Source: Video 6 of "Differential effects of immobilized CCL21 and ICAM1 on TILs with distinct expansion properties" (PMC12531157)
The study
The authors grow tumor-infiltrating lymphocytes (TILs) from patients' tumors on plastic with or without a coating of the chemokine CCL21 and the adhesion molecule ICAM1 (a "synthetic immune niche", SIN), and test their expansion and function.

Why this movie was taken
It is one of a set of co-culture assays. Human melanoma cells were labeled with CFSE (green), left 4 h to adhere, then given TILs from the same tumor (T459), previously expanded on the SIN coating, at 3 TILs per target. The TILs carry no stated label. Propidium iodide in the medium marks dead cells (presumably the red signal). Grey is oblique illumination. Companion movies show targets alone and TILs grown uncoated. The paper is inconsistent on whether T459 is low- or high-expanding, and so on when the coating was used. Single panel; methods state one image per 5 min for 48 h, captions mention 72 h; no clock is printed. Scale bar 50 µm.

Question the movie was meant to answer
What happens to the melanoma cells over time in the presence of TILs expanded on the coating?

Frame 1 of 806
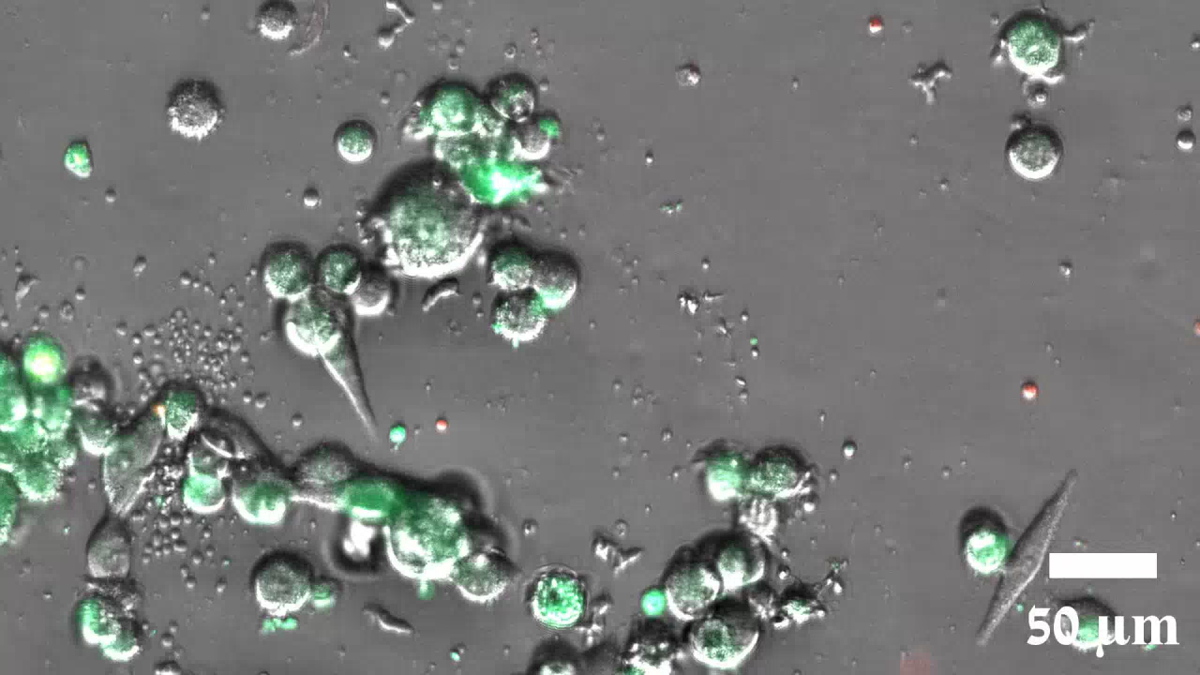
Tumor-infiltrating lymphocytes meet melanoma cells from the same patient here, so some may recognize the targets' own antigens. In other work, a cytotoxic T cell crawls until its receptor engages peptide–MHC class I, then stops, forms a synapse and delivers perforin and granzymes. The target may round, bleb and finally lose membrane integrity. Propidium iodide then enters and binds nucleic acid, while CFSE, bound to the target's proteins, can leak out or leave in fragments. The movie tests whether TILs expanded on CCL21 and ICAM1 bring about that sequence.

At the start, the melanoma cells look largely intact: most retain CFSE, unevenly, and exclude propidium iodide. Many are round, about 20–25 µm across, and clustered, with one giant cell near 50 µm. Only a few have spread, including a tapered cell and a thin spindle, so rounding after just hours of adhesion cannot be read as death. The few propidium iodide-positive bodies are only about 5–7 µm across, probably debris or small dead cells rather than whole targets. Small, irregular, elongated bodies between the clusters could be polarized TILs, but without a label or motion I cannot separate them from fragments. No killing can be inferred yet.

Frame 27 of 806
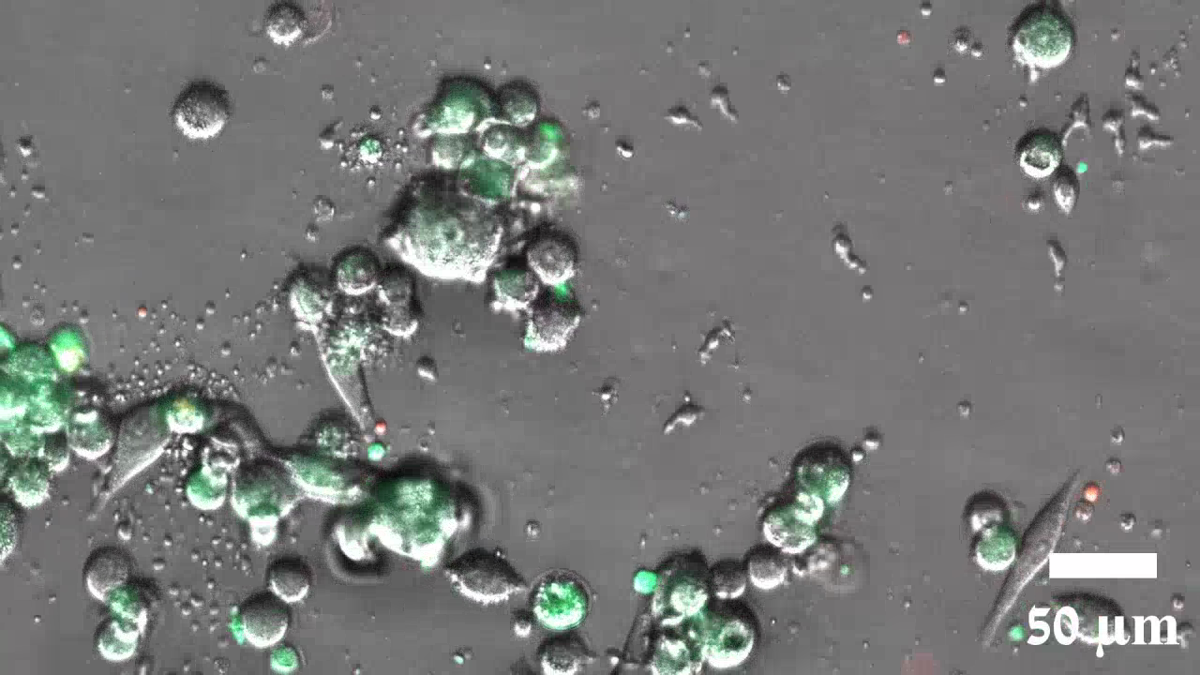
The TILs are now searching the field, and a few melanoma cells have begun to die without yet admitting propidium iodide. The small elongated bodies I could not identify earlier are mostly motile lymphocytes: they change shape and place between frames, and several have gathered around an isolated pair of targets, one apparently touching a target.

The round cell beside the tapered one goes from smooth to densely blebbed by frame 5 (about 20 minutes at the stated interval) and is still blebbed at frame 27. A small isolated CFSE-positive cell has broken into a cluster of vesicles by frame 10. Blebbing with CFSE retained and propidium iodide excluded fits apoptosis, in which caspase-cleaved ROCK1 typically drives actomyosin contraction before the membrane fails. The brightest cell beside the giant cell dims and blurs late, possibly from leakage.

I cannot see a stable synapse preceding these changes, so TIL killing is plausible but spontaneous death remains possible. Most targets, including the giant cell and the spindle, persist.

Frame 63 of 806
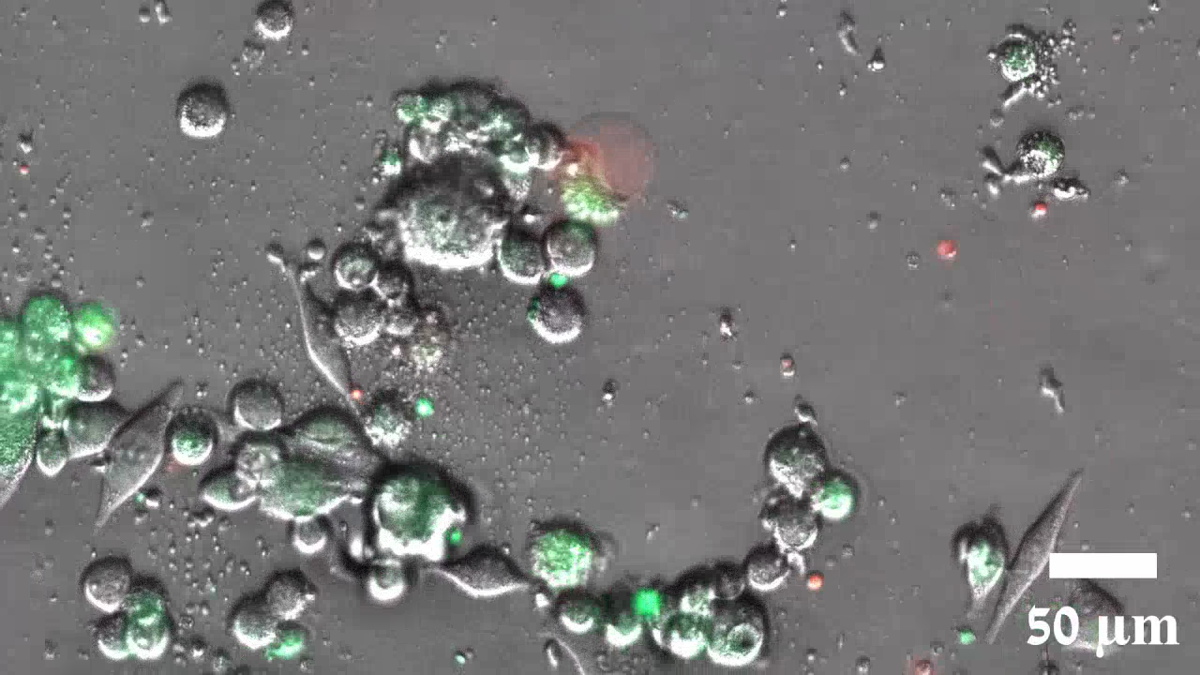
Some melanoma cells now progress from blebbing to membrane failure, and TIL killing has its best support so far at the isolated pair. Lymphocytes have touched the upper target since about frame 25; it is still smooth with an elongated TIL at its edge at frame 31, crumples at frame 33 and is covered in blebs by frame 35, so it changes within about 20 minutes. It sheds vesicles by about frame 47. Contact followed by abrupt blebbing fits delivered cytotoxicity, though a synapse remains unresolved. A spindle-shaped body about 23 µm long, perhaps an activated lymphocyte, stays attached to the lower target throughout. That target turns rough by about frame 51, yet keeps some CFSE and excludes propidium iodide.

Beside the giant cell, the dimming neighbour swells a thin balloon that stains faintly with propidium iodide from about frame 39, supporting the earlier suspicion of leakage. This suggests secondary necrosis, with dye probably binding dispersed nucleic acid. A similar ballooned corpse appears to leave the right-hand chain and drift away.

The blebbed cell separates from the tapered cell and shows a hint of propidium iodide at frame 63, over 4 hours after blebbing began at the stated interval. The bright round cell in the lower chain newly blebs. The giant cell, spindle and tapered cell survive, so death remains selective.

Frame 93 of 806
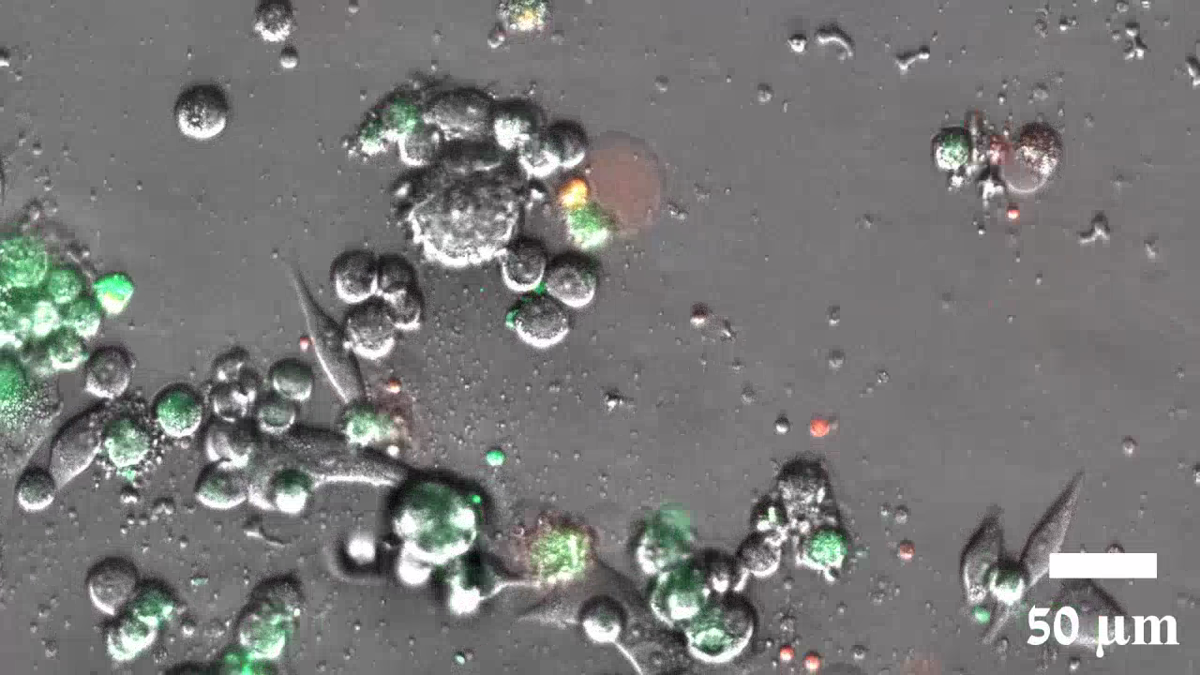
More melanoma cells now complete the path from blebbing to membrane failure, while new ones enter it. At the isolated pair, the upper corpse and its vesicles come to rest against the lower target by frame 65, with TILs beside both. The lower target, already rough, loses its CFSE between about frames 75 and 83, darkens with dye, and swells a balloon faintly stained by propidium iodide by frame 93. Losing both targets in sequence strengthens the case for TIL killing there.

The earlier hint of propidium iodide beside the tapered cell becomes definite, and the bright cell in the lower chain admits dye while keeping CFSE, so CFSE retention does not mean survival.

A spread cell beside the CFSE-rich cluster shortens, is round by frames 83–88, and blebs by frame 93. This fits loss of adhesion followed by apoptotic contraction, though no stable TIL contact is resolved. In contrast, a nearby cell rounds smoothly and is replaced by two similar spheres, probably a division. The giant and tapered cells persist.

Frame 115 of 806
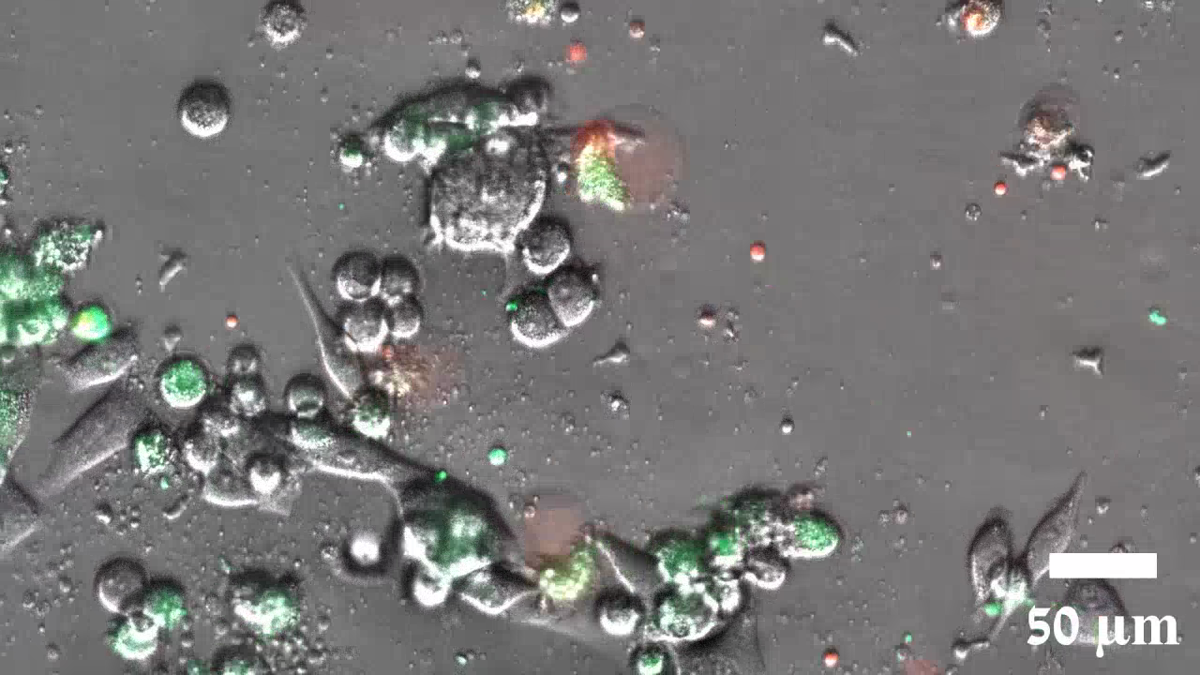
Dying melanoma cells now move from blebbing into late membrane collapse. In the lower chain, the corpse that had admitted propidium iodide develops a dye-stained haze by frame 108 and a smooth, faint balloon by frame 115, while CFSE stays in the crumpled remnant. The corpse beside the giant cell has the same layout, its balloon now fainter. Probably water enters through the failed membrane and lifts it off a condensed body that retains CFSE-bound protein, while dispersed nucleic acid binds propidium iodide.

At the isolated pair, the two corpses separate between frames 104 and 108. Both now stain, and elongated TILs remain against one, so contact outlasts death and does not by itself prove killing.

The cell that rounded at the edge of the CFSE-rich cluster keeps blebbing without propidium iodide. A CFSE-positive cell of a lower cluster also looks ragged by frame 115, but a CFSE-rich corpse is shedding vesicles right beside it, so adherent debris may roughen its outline. Near the former, rounded cells flatten and spread; if these are the earlier spheres, that supports division. The giant and tapered cells persist.

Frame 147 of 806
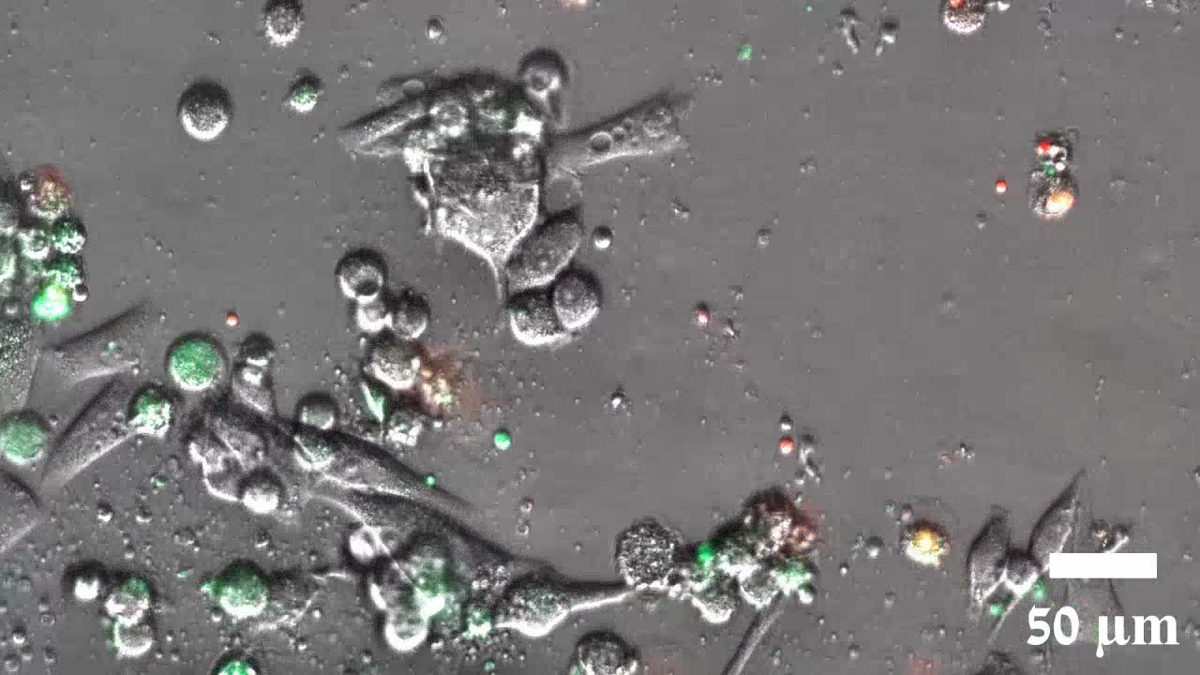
Death now spreads within the clusters, while other melanoma cells still spread and elongate. The CFSE-rich cluster breaks into separate beads from about frame 131, and propidium iodide enters its upper edge by frame 136. The outer end of the right-hand chain also takes up dye, clearly by frame 136. Beside it, a weakly labelled round cell becomes densely blebbed by frames 131–136, still excluding dye.

The tapered cell, a long-standing survivor, meets an elongated, probable TIL at its tip around frame 119, thins under a propidium iodide-positive corpse from frame 125, and is still stretched at frame 135. By frame 137 its process is gone and beads and vesicles lie in its place, so it probably broke up within about 10 minutes, although neighbours crowd it.

The ballooned corpse beside the giant cell detaches and drifts off, and a live cell spreads across its place. The giant cell itself flattens and grows a pointed tail. The ragged CFSE-positive cell of the lower cluster is smooth by about frame 131 and dye-free, so its roughness was most likely adherent debris.

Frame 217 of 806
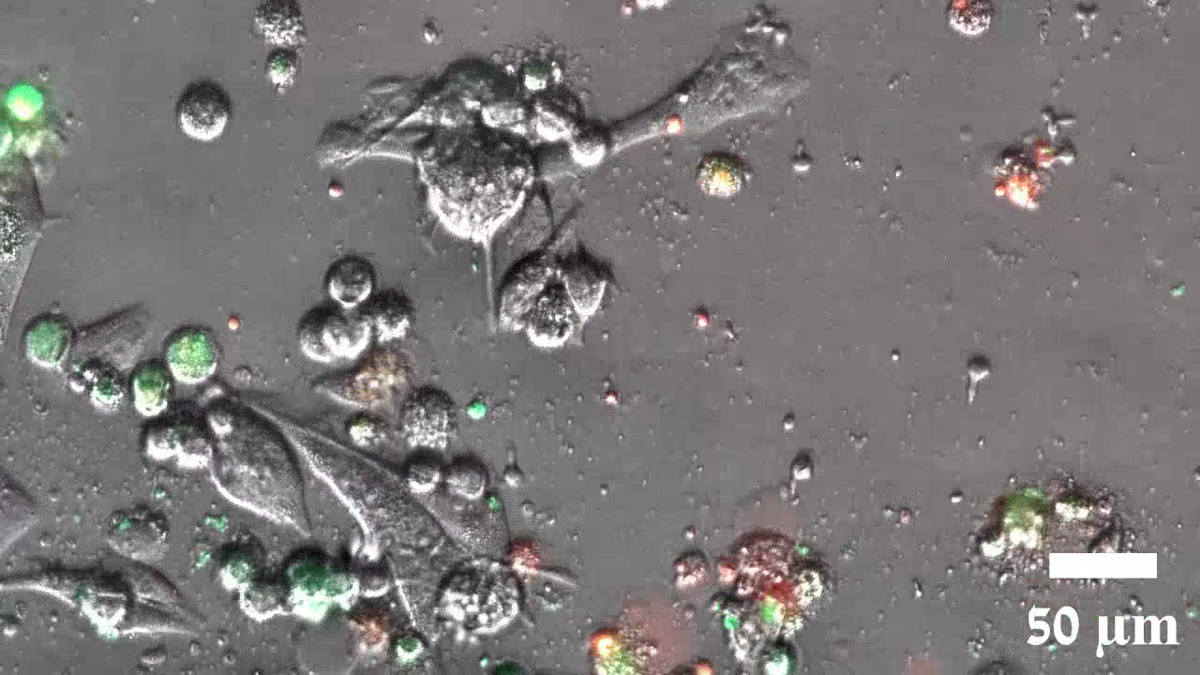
Well-spread, apparently healthy melanoma cells now enter the death sequence, so loss is no longer concentrated among cells that were already round or clustered. The isolated spindle-shaped pair stays attached through frame 183. A CFSE-rich, already dying body arrives beside it by frame 187, and the cell it touches beads by frames 187–189. The other stays spread, with an elongated, probable TIL at its tip at frames 191–193, then breaks into vesicles between frames 195 and 197, within about 10 minutes. Much of the propidium iodide first seen there, from frame 197, lies in a balloon on the arriving body, so it does not time the pair's own membrane failure. TIL contact just before the second collapse makes killing likely, but no synapse is resolved.

Death is slower elsewhere. The cell that had stretched from the lower chain retracts and rounds by frame 159, then blebs heavily from about frame 182, yet still excludes dye at frame 217; its actomyosin cortex is probably contracting while the membrane holds. A cell beneath the giant cell also blebs without dye.

Resistance persists alongside this: the giant cell survives, its upper-right neighbour lengthens behind a broad leading edge, and several lower-left cells remain spread.

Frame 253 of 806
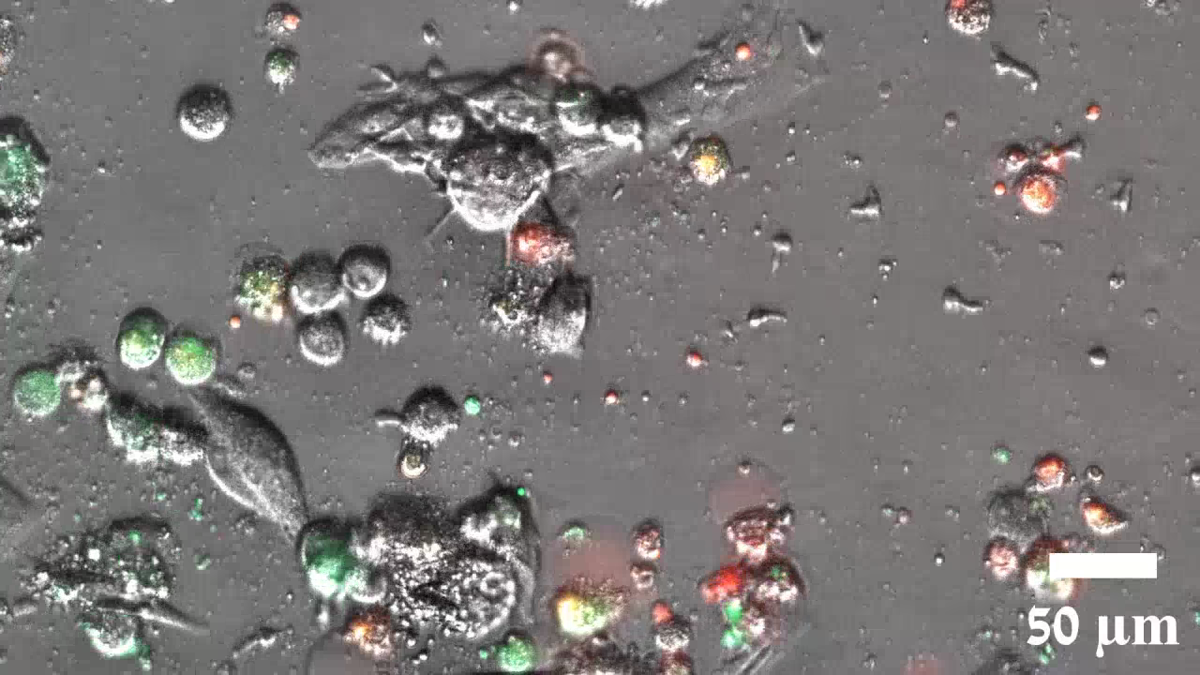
Large, well-anchored melanoma cells now collapse abruptly. The broad spread cell beside the spindle-shaped survivor is still extended at frame 223, its edge roughens by frames 225–227, and by frame 229 it has pulled into a rough mound, trailing a thin retraction fibre to its old attachment. The fibre is gone by frame 241, and the cell breaks into vesicles without clear propidium iodide entry. Adhesions probably release under strong actomyosin contraction, well before the membrane fails. Other spread cells farther along the substrate fragment between frames 225 and 241, although one tapered cell there stays attached.

Beneath the giant cell, elongated, probable TILs flank the group at frame 225. A cell there that was spread at frame 217 is densely blebbed by frame 231 and admits propidium iodide by frame 247, some 80 minutes later; another is reduced to vesicles, and a smoother body persists. Contact followed by this sequence fits TIL killing, without a resolved synapse.

TILs are now conspicuous across the open substrate. At frame 247 some lie along the spindle-shaped cell, yet it stays smooth and attached at frame 253, so brief contact need not kill. The giant cell also survives.

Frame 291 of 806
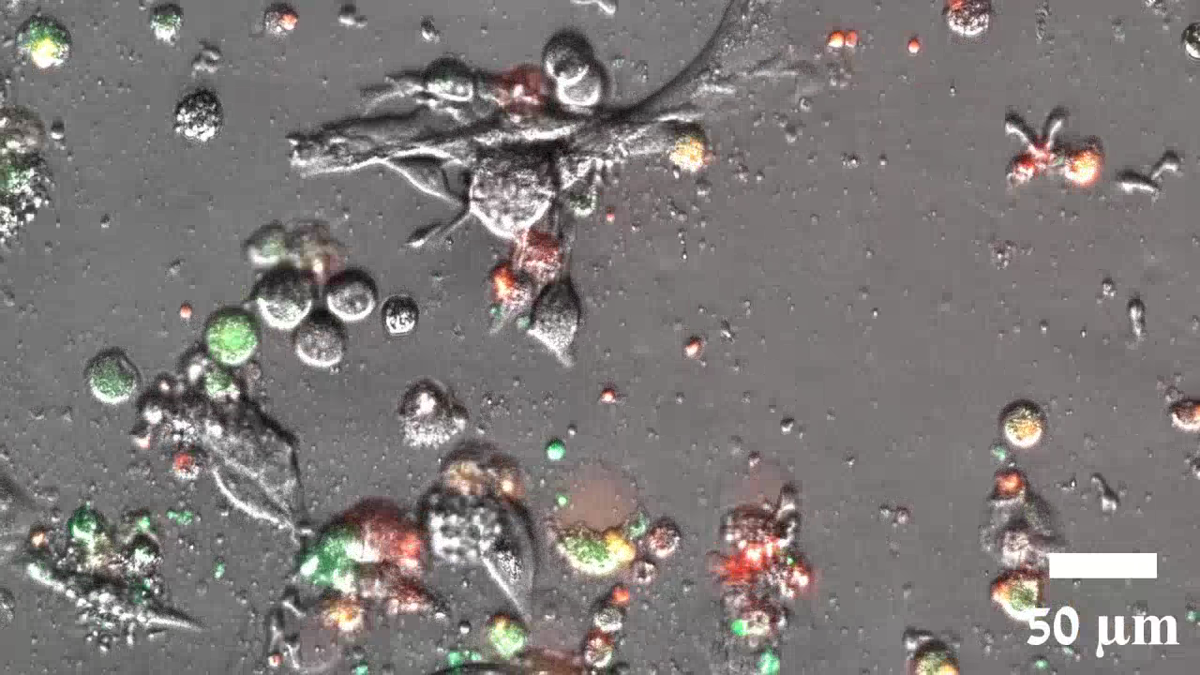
The large melanoma cell that broke up beside the spindle-shaped survivor now loses its membrane barrier. Its vesicle mound still excludes propidium iodide at frame 259, stains clearly by about frame 275, and becomes a swollen, dye-stained dome by frame 291. Staining thus lags fragmentation by about three hours at the stated interval, which fits apoptosis ending in secondary necrosis and means that dye undercounts dying cells. The heavily blebbed cell against this mound still excludes dye, and by about frame 285 a second smooth, spindle-shaped cell stands clear beside it.

The first spindle-shaped cell gathers corpses and CFSE-positive remnants at its upper end, and its surface roughens. It remains attached and excludes dye, so adherent debris explains this as well as early injury does. An elongated, probable TIL seems to shift around an already rough round cell nearby, which ends irregular and blebbed, but I cannot show that contact caused this.

Beneath the giant cell, the smoother body grows a pointed tail, indicating live adhesion. The giant cell and three smooth round cells also persist. TILs still press against dye-positive corpses of the first isolated pair.

